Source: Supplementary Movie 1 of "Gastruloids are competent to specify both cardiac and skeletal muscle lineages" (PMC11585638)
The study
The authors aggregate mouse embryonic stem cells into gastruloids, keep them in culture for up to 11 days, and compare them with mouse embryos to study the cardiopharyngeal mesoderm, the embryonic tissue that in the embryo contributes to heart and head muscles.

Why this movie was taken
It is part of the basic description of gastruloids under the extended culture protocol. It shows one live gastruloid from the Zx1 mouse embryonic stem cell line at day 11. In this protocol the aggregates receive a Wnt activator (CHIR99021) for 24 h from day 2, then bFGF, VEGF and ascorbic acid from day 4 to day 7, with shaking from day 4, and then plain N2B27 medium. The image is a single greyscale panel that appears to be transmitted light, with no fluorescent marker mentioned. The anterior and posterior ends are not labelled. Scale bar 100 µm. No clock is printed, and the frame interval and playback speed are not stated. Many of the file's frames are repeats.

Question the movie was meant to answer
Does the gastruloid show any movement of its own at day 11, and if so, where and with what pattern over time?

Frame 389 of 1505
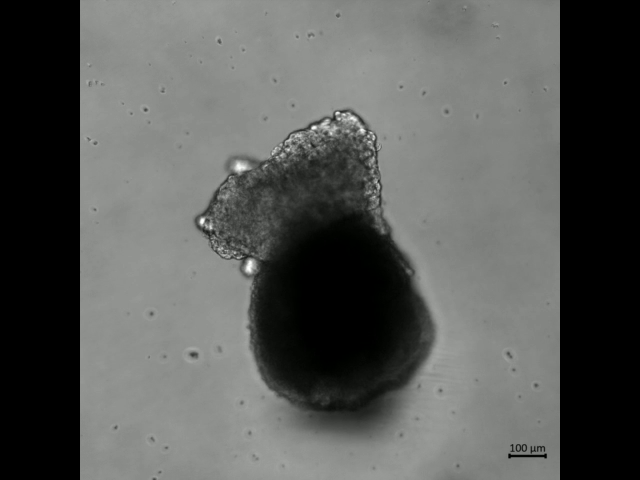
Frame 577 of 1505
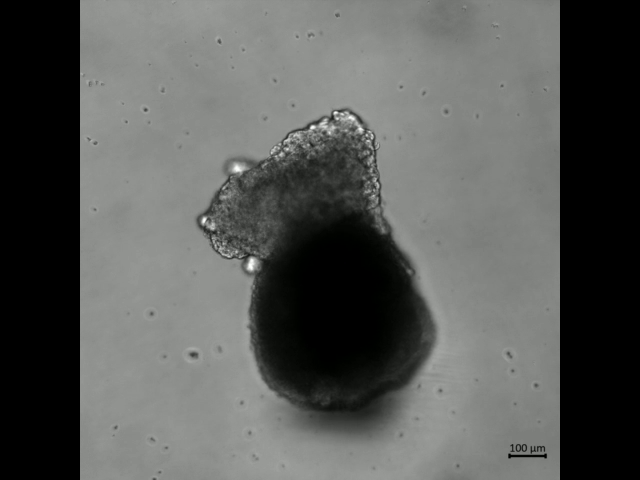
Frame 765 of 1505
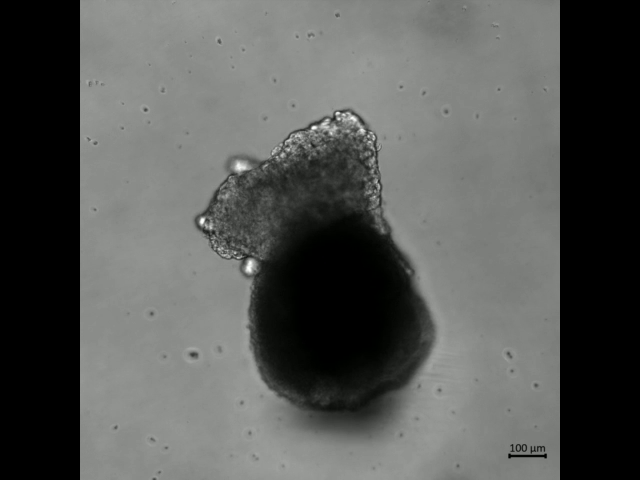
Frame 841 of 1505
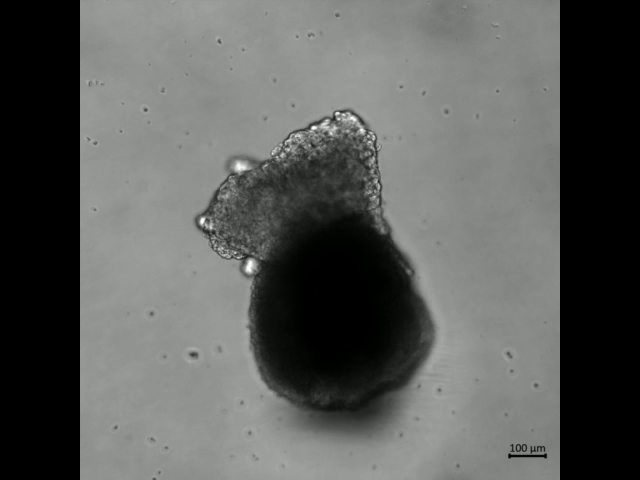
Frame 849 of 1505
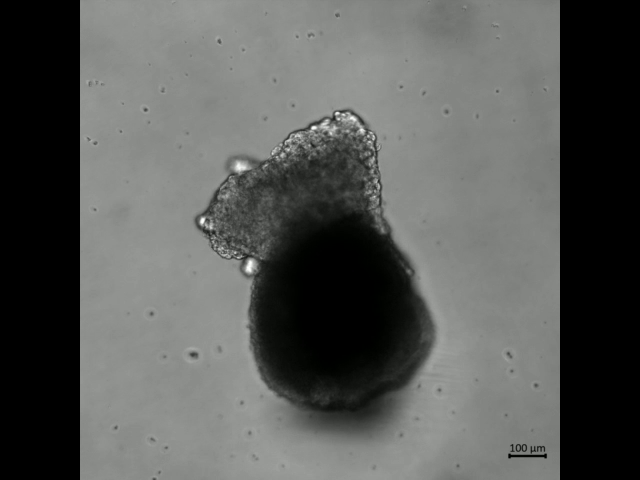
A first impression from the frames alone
An underlying clock may survive the extra beats: disturbed intervals add up to about two normal cycles. Seen in frames: the usual spacing is about 54-60 frames. Across disturbed stretches the total is close to two cycles: 262 to 376 is 114 frames with a double event inside, 577 to 691 is 114 frames with an extra pull at 601, and 1261 to 1369 is 108 frames with pulls at 1297 and 1315. In the last case 1315 itself falls on the 54-frame grid (1261, 1315, 1369, 1423), so 1297 looks inserted without shifting the series. The small event at 877 also does not delay the 919 pull. Established knowledge: fully compensatory pauses and interpolated beats occur when an extra beat does not reset the main pacemaker. Inference: the pacemaker may be partly isolated from the tissue that generates extra beats. The stretch 478 to 577 (99 frames) and the pause 1045 to 1141 (96 frames) fit less well, so this could be coincidence.

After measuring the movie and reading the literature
Skipped beats probably come from slow filming
Extra pulls in one beating gastruloid seem to leave an underlying clock undisturbed, but most pulls run backward for heart muscle (20 of 26), so the rhythm is more likely a stroboscope effect of slow filming, although the true frame rate is unknown.

What cannot be tested comes first: the real time between pictures is not stated, so whether these are true beats cannot be settled here.

The first reader saw that disturbed stretches of one day-11 gastruloid's beating add up to about two ordinary cycles, and suggested a pacemaker that survives extra beats. The events are there: tracking the lobe recovers the pulls and the sums of 114, 114 and 108 frames. But the file holds about 252 distinct images, so a cycle is nine or ten pictures.

The arithmetic is weak. A short interval plus the next equals two cycles in 2 of 7 cases on a hand list and 1 of 6 on a thresholded list. If any nearby span counts, it is 6 of 7 and 4 of 6, but shuffled intervals give 3.4 and 2.0 (p=0.08 and 0.16). Events do keep to a 55-frame grid somewhat better than shuffled intervals (p=0.05 overall, 0.01 in the reader's range), with choices made after looking. The other movie shows no grid (p=0.70).

The shape of the pulls suggests why. Heart muscle shortens fast and relaxes slowly. Here 20 of 26 events do the reverse, creeping inward and then being at rest one picture later; only one, the 'inserted' beat at 1291, has the expected form. Transitions between rest, upstroke, peak and ramp run backward 76 times and forward 10. Seven ramp pictures moving toward relaxation have the same displacement pattern as those moving toward contraction, while upstroke pictures do not. A camera taking roughly one picture per beat, slightly early each time, would show a slowed, reversed beat that sometimes flips direction with small timing changes. A simulated phase of this kind gives double events and gaps without extra beats.

Several results count against this. Movie 2, with the same number of pictures, runs forward in 23 of 28 events, so adequate sampling with this one movie exported in reverse is possible. The simulation closes fewer short intervals to two cycles (38-45%) than seen, and accumulating jitter seldom yields the grid excess. I therefore put aliasing at about 70%, reversed export at 10%, a noisy pacemaker at 10% and a protected pacemaker at 5%.

The paper reports beating and its percentage, not timing; Fig. 4, Supplementary Fig. 1 and the movie descriptions add none. Aliasing in beating-heart microscopy is known (PMC7720908), as is phase resetting in cardiac spheroids (PMC12900431). The conclusion covers this one gastruloid: its intervals should not be read as heart rhythm until the time stamps are known.

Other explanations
1. Movie exported in reverse, adequately sampled: about 10%. For: backward in 20 of 26 events; movie 2 forward in 23 of 28. Against: 1 full and several partial forward runs in movie 1. 
2. Adequately sampled, irregular beating of one noisy pacemaker: about 10%. For: no compensation test is significant. Against: slow-in, one-image-out in 20 of 26; the same ramp shapes crossed in both directions.
3. Extra beats over a protected pacemaker (first reader): about 5%. For: 54-frame grid at 1261-1423; grid p 0.05 whole movie, 0.01 in range. Against: next-interval sums 2 of 7 and 1 of 6; backward waveform; no grid in movie 2 (0 of 1).
4. Measurement or coding artefact: about 5%. For: encoder refreshes and lighting jumps exist. Against: scale-bar displacement below 0.04 px against 1-2 px in the lobe.

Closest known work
Nearest opened: PMC7720908 (passages), temporal aliasing in transmission microscopy of the beating zebrafish heart, warning that observed motion may not be the true sequence. Same kind of problem; left as new is only its likely presence in this gastruloid movie. PMC12900431 (opened, passages): phase resetting measured in human stem-cell cardiac spheroids, and modulated parasystole fitted to patient recordings. It is the physiology the reader proposes, but with timed stimuli and known timing. Seen in search only: PMC8178324 (beat intervals in cardiomyocyte clusters), PMC5684290 (beat fluctuation), PMC8709242 (cardiac gastruloid review). No paper on gastruloid beat timing appeared in five searches, which is not proof of absence.

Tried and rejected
Row-by-row scan signature by 6-pixel bands: no clear scan front. Frame interval from debris diffusion: particle size unknown, undecided. Lag-1 interval correlation: 0.04 (thresholded) and -0.26 (hand list), no firm clock-plus-jitter signature. Loop phase by rank: 85% of steps backward, but rank noise on the rest plateau makes its mean period unreliable (12.8 images), so I rely on the state-transition count instead. My first estimate of 80% for aliasing was lowered to 70% because movie 2 runs forward. The meaning of 'backward' rests on general knowledge that heart muscle relaxes more slowly than it contracts.

